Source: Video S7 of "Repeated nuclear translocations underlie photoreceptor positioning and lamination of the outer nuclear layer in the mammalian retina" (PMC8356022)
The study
The authors film rod and cone photoreceptors in living explanted mouse retinas and test which parts of the cytoskeleton and which motor proteins act in positioning their nuclei.

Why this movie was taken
It is part of the basic description of the microtubule cytoskeleton in rods, with no drug added. Rods express EB3-tdTomato (red) from the rod-specific Nrl promoter; EB3 binds microtubule plus ends. The retina was electroporated at postnatal day 0.5 and cultured for 4 days before two-photon imaging. One panel shows part of a single rod within the tissue, at its basal process (the growing axon). The white arrowhead marks a tdTomato-positive axon growth cone. Frames are 15 s apart, from 00:00:00 to 00:09:45 (hh:mm:ss). Scale bar 2 µm. The caption does not state which end of the image is apical.

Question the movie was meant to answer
How does the EB3-tdTomato signal in a rod's basal process behave over about ten minutes, and does its distribution change?

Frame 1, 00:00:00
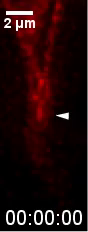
The rod is building its axon: at this stage a young photoreceptor extends a basal process toward the outer plexiform layer, where it will form its synaptic terminal. Microtubules supply the process with both a stiff core and tracks for motor-driven transport, and may also help position the nucleus, which is the study's wider concern. EB3 binds the growing plus ends of microtubules, so EB3-tdTomato reports where tubulin is being added, over a dimmer background of unbound or lattice-bound protein. In photoreceptors, minus ends lie at the basal body and plus ends at the synaptic terminal (PMC8626856), so most growth should run toward the cone. EB3 comets average about 0.11 µm/s in sensory growth cones (PMC6056669) and 0.08 µm/s in retinal ganglion cell neurites (PMC12876149). At 15 s intervals a comet could cross a micron or more between frames, so this recording should reveal shifts in where EB3 concentrates better than individual tracks.

At the start, EB3 is already enriched at the marked growth cone, in a short streak aligned with the process, with further bright patches within about 2–3 µm behind it. Behind these, two fainter strands converge into the process, probably the tapering cell body edges, though a neighbouring labelled rod is possible. Only weak signal extends past the cone, for about 3.5 µm. The enrichment suggests plus ends gathered there, but one frame cannot establish growth.

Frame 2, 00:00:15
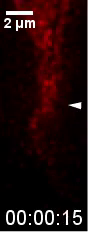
EB3 has redistributed within the process in 15 s: the compact streak at the growth cone is gone, replaced by a more uneven, patchy signal along the shaft, and brighter patches now lie nearer the cell body. This is fast enough for plus-end turnover, since EB3 exchanges on growing ends within seconds and leaves them when growth pauses or switches to shortening. The patches cannot be matched between frames, though, so neither comet direction nor a catastrophe can be read from this.

The shaft has also shifted sideways by about half a micron, and the two strands behind it now look more merged. That suggests the tissue moved or the focal plane changed, which could itself dim the streak. The authors' mark for the cone now sits almost 1 µm closer to the cell body, but weak signal persists beyond it, including a small patch off to one side, so retraction is not established.

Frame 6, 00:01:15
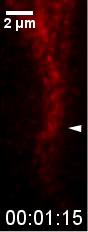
The EB3-rich part of the process now reaches further from the cell body, but much of this move is shared by the rod as a whole. The marked growth cone holds almost still until about 00:00:45, then advances roughly 0.8 µm in each 15 s step, for a total near 1.7 µm. That reverses the earlier backward shift and leaves it about 0.9 µm beyond its starting position.

The two steps differ. By 00:01:00 the front moves out while the cell body taper stays put, so growing plus ends pushing into a stretch that held little EB3 would fit. The front's pace, about 0.05 µm/s, is slower than typical comets, as expected if many microtubules grow and shrink out of step, though sliding of the microtubule bundle is possible. By 00:01:15 the taper, shaft and front all shift outward by more than 1 µm and sideways by about 0.3 µm, so tissue movement explains that step better.

The faint signal beyond the cone also reaches 1.5–2 µm further than before, so EB3 is not simply filling a fixed distal stretch. The distal bend straightens, and a change in focus may contribute. The patches along the shaft still cannot be followed as comets.

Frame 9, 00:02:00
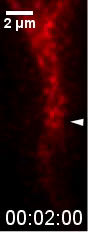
The growth cone's advance stalls and partly reverses, so EB3 appears to mark a fluctuating front rather than steady axon extension. The cone gains only about 0.3 µm by 00:01:30 and holds until 00:01:45. It then drops back about 0.8 µm by 00:02:00. The taper and shaft also move toward the cell body, by roughly 0.4–0.5 µm, so tissue movement probably accounts for about half of the drop.

EB3 keeps rearranging behind the front. At 00:01:45 it concentrates in a short streak about 3 µm behind the cone, along with a patch about 1 µm beyond it. By 00:02:00 the distal patch has faded and clusters lie just behind the cone. Asynchronous growth and shrinkage of microtubules could produce this, with a few probing beyond the main bundle. Weak distal signal remains, so the axon itself has not clearly retracted.

The cell body taper brightens as well, so a focus shift probably contributes to the overall gain, and more polymerization cannot be inferred from it.

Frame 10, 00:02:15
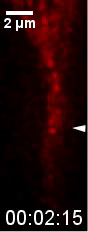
The EB3-rich front moves away from the cell body again, regaining about 0.5 µm of the roughly 0.8 µm it had just lost. This fits the picture of a fluctuating front better than a committed retraction. EB3 at the growth cone changes from several scattered clusters to one small, compact spot at the leading edge of the bright stretch. One or a few growing plus ends at the tip of the bundle could produce that, though the spot cannot be matched to an earlier cluster.

Nearer the cell body, EB3 now lies in short streaks along the process axis, and the patch on the side of the shaft has gone. The streaks are probably plus ends on aligned microtubules, but at 15 s spacing their direction is unknown.

The cell body taper dims again, so its earlier brightening was probably largely a focus change. Weak signal still extends several micrometres past the cone, with no clear axon growth or loss.

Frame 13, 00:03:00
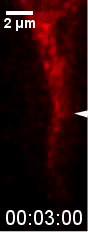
The marked growth cone withdraws about 1.1 µm toward the cell body, in steps: back about 0.5 µm by 00:02:30, forward 0.3 µm by 00:02:45, then back about 0.9 µm by 00:03:00. Clusters nearer the cell body also move that way in the last step, though apparently less, so tissue movement probably accounts for part of the retreat.

EB3 now concentrates behind the cone. The compact spot at its tip is gone by 00:02:30, a broad cluster stands out in the proximal shaft at 00:02:45, and by 00:03:00 EB3 is strong from the taper into the shaft. More plus ends growing there could explain this, but better focus could too, since the distal strand also sharpens.

That strand carries small EB3 clusters almost 4 µm past the cone, where the broad shaft narrows abruptly. The cone may therefore be a swelling on a longer axon, or the tip of one axon beside another, rather than simply the EB3 front I described earlier.

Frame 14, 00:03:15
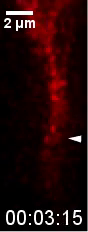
The growth cone's mark makes its largest single step so far, about 1.9 µm away from the cell body in 15 s, more than recovering its recent withdrawal. That is roughly 0.12 µm/s, within the range of EB3 comets in other neurons. But the stretch it enters already held EB3: a compact spot now just behind the cone lies where a spot sat on the narrow distal strand 15 s ago, about 1 µm past the cone's old position. What changes is that the broad, EB3-filled part now extends over a length that was narrow before. A swelling displaced along an existing process would do this, as would microtubules splaying there, and neither requires the axon to lengthen.

Nearer the cell body, the brightest EB3 cluster lies about 1.5 µm further out and the taper about 1 µm, so tissue rebound probably contributes. The faint signal past the cone still ends at about the same distance, however, so a uniform shift is not a full explanation.

The rest of the distal strand dims, perhaps because it left focus. Net axon elongation is not shown.

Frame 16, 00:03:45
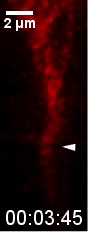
The growth cone holds the ground it gained in its last large step and then creeps on, about 0.15 µm by 00:03:30 and 0.45 µm by 00:03:45. The main EB3 clusters in the shaft stay at nearly the same distance from the cell body, so this small advance does not look like a shift of the whole stretch. Local regrouping of plus ends near the cone is more likely, although the process also swings sideways and back by about half a micron.

The compact spot behind the cone is gone within 15 s, as expected for short-lived growing ends, and weaker clusters sit around the cone at 00:03:45. EB3 is now strongest about 4 µm behind it, where the two taper strands reappear and converge. Microtubules funnelling from the cell body edges into the axon could explain this, but a focus change or neighbouring rod remains possible. The faint distal signal reaches the clock at the edge of the view at 00:03:30 and weakens again by 00:03:45, so it cannot mark a fixed axon tip and elongation is not shown.

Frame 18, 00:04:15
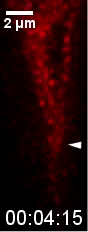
The growth cone has paused rather than continuing outward: it slips back about 0.4 µm by 00:04:00 and regains about 0.3 µm by 00:04:15. The process swings sideways by a similar amount, so tissue movement could explain these steps.

EB3 spreads out along the process. The strong patch about 4 µm behind the cone breaks into smaller clusters by 00:04:00, then into separate puncta extending from the cell body taper almost to the cone. Many plus ends growing at different positions would produce this, as expected for an axon filled with short, overlapping microtubules. Sharper focus at 00:04:15 probably helps resolve them, so more growth is not implied.

One taper strand also becomes a row of puncta beside a dark gap. Microtubules along the cell body edge, with EB3 sparse inside, would fit, but a neighbouring rod remains possible.

Beyond the cone, a small spot appears about 2 µm out, then one nearly 4 µm out. A single comet at about 0.1 µm/s could link them, but the match is uncertain.

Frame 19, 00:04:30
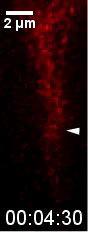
The growth cone drops back about 1 µm toward the cell body in 15 s, undoing about half of the large advance seen at 00:03:15. The patterns in the shaft and taper move the same way, by roughly 0.6–1.3 µm, and the faint signal past the cone also draws in by about 1 µm. The rod as a whole has therefore probably slid with its tissue, and neither axon retraction nor loss of EB3 from plus ends at the front is needed to explain the step.

Most of the separate puncta from 00:04:15 are gone, replaced by a finer, grainier signal, with only a few small clusters near the cone. Plus ends turn over this quickly, but the image is also noisier, so a drop in polymerization is not implied.

The taper looks narrower and its strands lie closer together, with the dark gap partly filled. A shift in focal plane or tissue probably explains this, and makes small differences in the faint distal signal unreliable.

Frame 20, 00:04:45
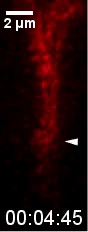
The growth cone moves back out about 0.8 µm, recovering most of what it lost 15 s ago, so that retreat was another brief fluctuation. The cone also looks more like a distinct structure. EB3 now fills a swelling nearly 2 µm wide beside the arrowhead, broader than the shaft leading into it, with small clusters around a dimmer centre. Microtubules splaying or curving as they enter a widened cone could give this pattern, as happens in growth cones of other neurons, but a ring this small is near the resolution and noise limit. The shape favours a swelling over a mere boundary of EB3 signal.

Faint signal still continues about 3–4 µm past the cone, so axon elongation is not shown. The distal process also swings sideways by over half a micron, so movement may account for some of the advance.

EB3 is strongest 5–6 µm behind the cone, and the taper strands separate again. Many growing ends may gather where the process leaves the cell body, though clearer focus probably contributes.

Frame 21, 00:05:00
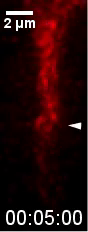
The growth cone swings back about 1.1 µm toward the cell body, its largest single withdrawal so far, at roughly 0.08 µm/s. It seems to keep its form as it moves: the widened end, with EB3 around a dimmer centre, reappears about 1 µm closer in. Loss of EB3 from growing plus ends at the front would not readily carry that shape along, so this favours a real swelling that shifts along the process with its microtubules. The taper strands also merge, and tissue movement or refocusing could account for part of the shift.

Within the swelling, EB3 gathers into brighter clusters on opposite sides, probably microtubule ends near its edges. The shaft and taper hold more EB3 too, but such a broad gain may reflect focus.

Beyond the cone, a thin strand becomes clearer and still reaches about as far as before. The longer axon, if this strand belongs to it, has therefore not retracted.

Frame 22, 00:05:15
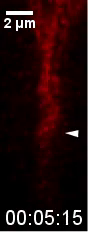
The growth cone moves back out by about 0.55 µm, recovering half of its last withdrawal, but much of this is probably tissue movement rather than microtubule growth. Since 00:04:15, the taper strands have separated when the cone sits further out and merged when it falls back. They part again here, as expected if the rod rocks along its axis or through the focal plane.

EB3 also changes pattern. The clusters on opposite sides of the cone give way to a dimmer, slanting band that crosses the process toward its tip, with one small spot near the end. Turnover of plus ends could do this within 15 s, but the whole process is dimmer. The widened shape did not survive, so my argument that it travels as a stable swelling is weaker.

Nearer the cell body, EB3 forms a narrow streak about 2 µm long where the strands converge, probably aligned microtubules entering the axon. Faint patches persist 3–4 µm past the cone, so axon loss is not shown.

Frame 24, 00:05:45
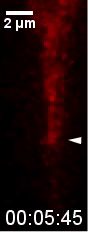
The growth cone slips back about 0.35 µm by 00:05:30, then moves out about 0.85 µm by 00:05:45, for a net gain near 0.5 µm. That is another fluctuation of the EB3-rich front, and faint patches still continue past it, so axon elongation is not shown.

EB3 passes from a grainy, scattered pattern into a straighter column ending in a cluster at the cone, with a compact spot about 3 µm behind it. Plus ends growing within an aligned bundle would fit, with some gathered at its front. The slanting band seen at 00:05:15 is gone, but the process has also straightened and shifted sideways by roughly half a micron, so movement contributes.

The taper strands now look merged while the cone sits further out, which weakens my earlier rule that they part when it advances; rocking alone does not explain the front's position.

At 00:05:30 a small EB3 cluster lies almost 3 µm past the cone, then fades, as a brief distal growth episode might, or a focus shift.

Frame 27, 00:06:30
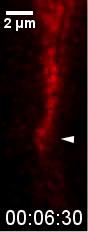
The growth cone makes another out-and-back excursion and then bends sideways, with no net advance. It moves out about 0.8 µm by 00:06:00, drops back 0.6 µm by 00:06:15 and another 0.3 µm by 00:06:30. The last drop is doubtful, because EB3 at the tip still reaches about as far and now extends some 0.7 µm past the mark.

The new event is a local bend. From 00:06:15 the last 1–2 µm of the EB3-rich process tilts, and by 00:06:30 it is displaced about 0.7 µm sideways while the shaft above stays in line. Tissue drift would carry both together, so the cone probably steers, or its microtubules buckle or curve within a widened end. EB3 clusters at the bend and again about 1 µm further along a hooked path, which fits plus ends following a curved edge.

Behind the cone, EB3 builds into a bright, narrow column about 4–6 µm back. More growing ends could do this, but sharper focus could too. Faint distal signal persists.

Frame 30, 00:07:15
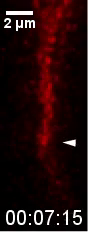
EB3 concentrates into the growth cone while the cone barely moves, so this looks more like local gathering of plus ends than axon extension. The hooked path becomes a wedge about 1 µm wide by 00:06:45, then a compact cluster at 00:07:00 that is the brightest spot in the process, before shrinking and dimming by 00:07:15. The cone gains only about 0.6 µm, then gives back half.

Over the same period, the bright column in the shaft appears about 1 µm further out at 00:06:45, far more than the cone's advance, and is dispersed by 00:07:00. A group of plus ends growing outward into the cone would fit, in the direction expected for axons, but the two signals cannot be linked across 15 s.

The bend largely relaxes by 00:07:15, so it was transient flexing rather than lasting steering. A faint strand now continues about 3 µm past the cone, slanting the other way, which favours a swelling at a kink in a longer process.

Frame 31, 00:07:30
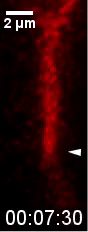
The growth cone shifts about 0.7 µm away from the cell body and the remaining kink straightens, but much of this is probably the rod moving with its tissue. The shaft and cone slide sideways together by up to about 0.4 µm, and the taper also sits further out, with one strand now entering it obliquely. Plus-end growth at the tip alone would not carry the taper along.

EB3 also changes from separate clusters on a thin shaft into a fuller, nearly continuous column about 1 µm wide, ending in a bright stretch about 2 µm long just behind the cone. Many plus ends growing along an aligned bundle could give this, but the taper brightens too, so better focus explains at least part of the gain, and more polymerization cannot be inferred.

Past the cone, signal drops sharply, yet a diffuse, slanting band reaches nearly 4 µm further, to where the clock hides it. That again fits a longer process beyond the marked cone, or a second one beside it, whose true end is out of view. The band is brighter at this edge than before, so outward movement of the distal process is possible, though focus has improved as well.

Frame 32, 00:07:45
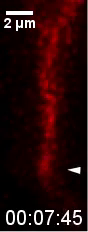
The growth cone advances about 1.3 µm away from the cell body in 15 s, roughly 0.09 µm/s, and its EB3 now forms a cluster about 1.5 µm long, set off from the shaft by a dimmer stretch. The cluster occupies a region that held only weak EB3 at 00:07:30. Plus ends growing into an existing distal process, while fewer remain just behind them, could produce this. A swelling sliding along the axon with its microtubules would look similar.

Tissue movement probably accounts for much of the advance, because the oblique strand meets the taper about 1 µm further out and a short parallel strand appears beside it. The column that looked continuous has also become narrow and fragmented. Plus-end turnover can do that within 15 s, but the whole process is dimmer and grainier, so less polymerization is not implied. The faint slanting signal past the cone runs under the clock and a trace now shows beyond it, so its end is out of sight and axon elongation can be neither shown nor excluded.

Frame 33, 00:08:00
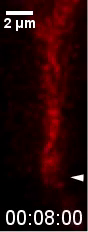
The growth cone holds the ground it gained in the last step, and EB3 now bridges the dim stretch that set the cone apart from the shaft. A narrow, slightly oblique streak joins them, as expected if plus ends are again growing through that stretch along the bundle entering the cone. The cone's mark moves out another 0.6 µm, but its EB3 cluster and outer edge stay at nearly the same distance from the cell body, so this step is not convincing advance.

The cone's EB3 does spread to just over 1 µm wide, and weaker signal beyond it divides into two short prongs, one ending in a small spot. Microtubules splaying into a widened cone could produce this, although the prongs are close to the noise.

Further out, the slanting distal signal is now clear beyond the clock at the very edge of the view, nearly 4 µm past the cone, where nothing showed before 00:07:45. The distal process has probably moved outward too, by growth or with the tissue, unless a neighbouring labelled process has entered the field. The process also shifts sideways by about 0.3 µm and the taper broadens, so movement and focus contribute.

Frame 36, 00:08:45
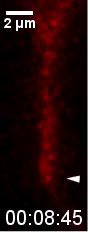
The growth cone now pauses while EB3 inside it gathers and disperses, so local microtubule turnover can change without the axon advancing. The cone stays within about 0.1 µm of its place until 00:08:30 and moves out only about 0.2 µm by 00:08:45. Its diffuse EB3 condenses by 00:08:15 into a bright oblique streak just over 1 µm long, which occupies nearly the same place at 00:08:30 but tilts the other way. Another cluster, about 5.5 µm further back, also stays nearly in place. Comets running at the 0.11 µm/s typical of other growth cones (PMC6056669) would move about 1.6 µm in 15 s, so these are probably sites where plus ends repeatedly arrive or stall.

By 00:08:45 both clusters are gone, leaving a fainter process with separate puncta, one near the cone's tip. The taper dims too, so lost focus or bleaching probably contributes, and reduced polymerization cannot be inferred. The two prongs do not persist, so I would not read them as splayed microtubules. Faint distal signal remains, out to the edge of the view.

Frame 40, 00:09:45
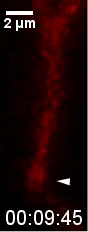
The growth cone makes one last back-and-forth excursion and ends about 0.2 µm further out. It withdraws about 0.6 µm by 00:09:00, advances 1.5 µm by 00:09:15 (0.1 µm/s), holds, then slips back 0.6 µm. The taper and shaft go back by about as much at 00:09:00 and out by about 1 µm at 00:09:15, so most of that swing is the rod moving with its tissue, despite a speed like that of growing plus ends. EB3 in the shaft recovers to a nearly continuous column at 00:09:00, so the dimming at 00:08:45 was mostly lost focus rather than bleaching.

In the cone, EB3 passes from a compact cluster to a longer patchy stretch with a spot at its tip, then a kinked path at 00:09:30, and finally a dimmer patch over 1 µm wide. Microtubules bending and regrouping within a flexible cone would fit. The cone swings one way while the upper shaft shifts the other, so the process also tilts.

Summing the steps, the marked cone finishes roughly 5 µm further out. Faint signal still slants on past it under the clock and shows at the edge of the view, some 3.5 µm beyond. The distal process has therefore not been visibly used up as EB3 moved outward. That is compatible with axon growth, although tissue movement and a possible neighbouring process leave true elongation unproven.

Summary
Microtubules stiffen a young rod's axon and serve as its transport tracks. EB3 binds their growing plus ends, so bright EB3 suggests where polymerization is concentrated, above a dimmer unbound pool. EB3 stayed spread along the basal process, from the cell body taper to the marked growth cone, but regrouped in almost every 15 s frame, as expected from asynchronous growth and shrinkage.

The cone moved back and forth: it was slightly behind its start at 00:03:00, about 2 µm ahead at 00:04:45, and in nearly the same place at 00:07:15. It then gained almost 3 µm more by 00:09:45, finishing about 5 µm further from the cell body. The cone's shape also varied, widening at 00:04:45, bending at 00:06:30 and ending as a broad patch. Swaying of the tissue and focus changes contributed throughout: in several large steps, such as 00:01:15, 00:04:30 and 00:09:15, the taper and shaft moved with the cone. The taper did not keep a matching net outward shift, however, so whole-tissue drift cannot easily explain all of the 5 µm.

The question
Partly answered. The distribution of EB3 does change: its clusters continually regroup along the shaft, and the EB3-rich front moves outward irregularly by about 5 µm, as 00:00:00, 00:03:00, 00:04:45, 00:07:15 and 00:09:45 show. EB3 is present at the cone throughout but is not consistently strongest there. At 00:03:00 the shaft and taper dominate, at 00:07:00 and 00:08:15 the cone holds the brightest cluster in the process, and at 00:09:45 it is among the brighter regions.

This fits dynamic microtubules in an advancing growth cone. The movie does not establish comet direction, polymerization rate or microtubule polarity, because 15 s steps prevent tracking. Without a membrane marker, axon elongation remains probable rather than proven.

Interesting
1. The faint process beyond the cone seems to move outward as well. Early on it reached 3–4 µm past the cone. From about 00:07:30 it runs under the clock, and from 00:08:00 labelled signal shows at the edge of the view, again about 3.5–4 µm past the cone. The cone is therefore not simply consuming a fixed distal stretch: the whole distal process may be extending or sliding, or a neighbouring axon may have entered the field. Confidence: moderate for the signal, low for its identity. Test: a wider field with sparse labelling, a membrane marker and a microtubule lattice marker.

2. The cone averages about 0.5 µm/min outward, about twice the 0.25 µm/min of extending sensory growth cones in culture (PMC6056669), yet single steps reach nearly 2 µm outward and 1.2 µm inward. Steps of the taper partly follow those of the cone, so tissue rocking explains some of this; motor pushing and actomyosin pulling could add to it. In those sensory growth cones, microtubule polymerization did not differ between extension and retraction (PMC6056669), so the direction of a step need not reflect plus-end growth. Confidence: moderate for net movement, low for cause. Test: a fiducial label in neighbouring cells, fast volumetric imaging, then dynein or myosin inhibition.

3. EB3 clusters sometimes stay in place, as in the cone and shaft at 00:08:15–00:08:30. Plus ends may repeatedly arrive or pause there, perhaps near future synaptic sites. Confidence: low. Test: 1 s imaging for comet tracks, alongside presynaptic markers.

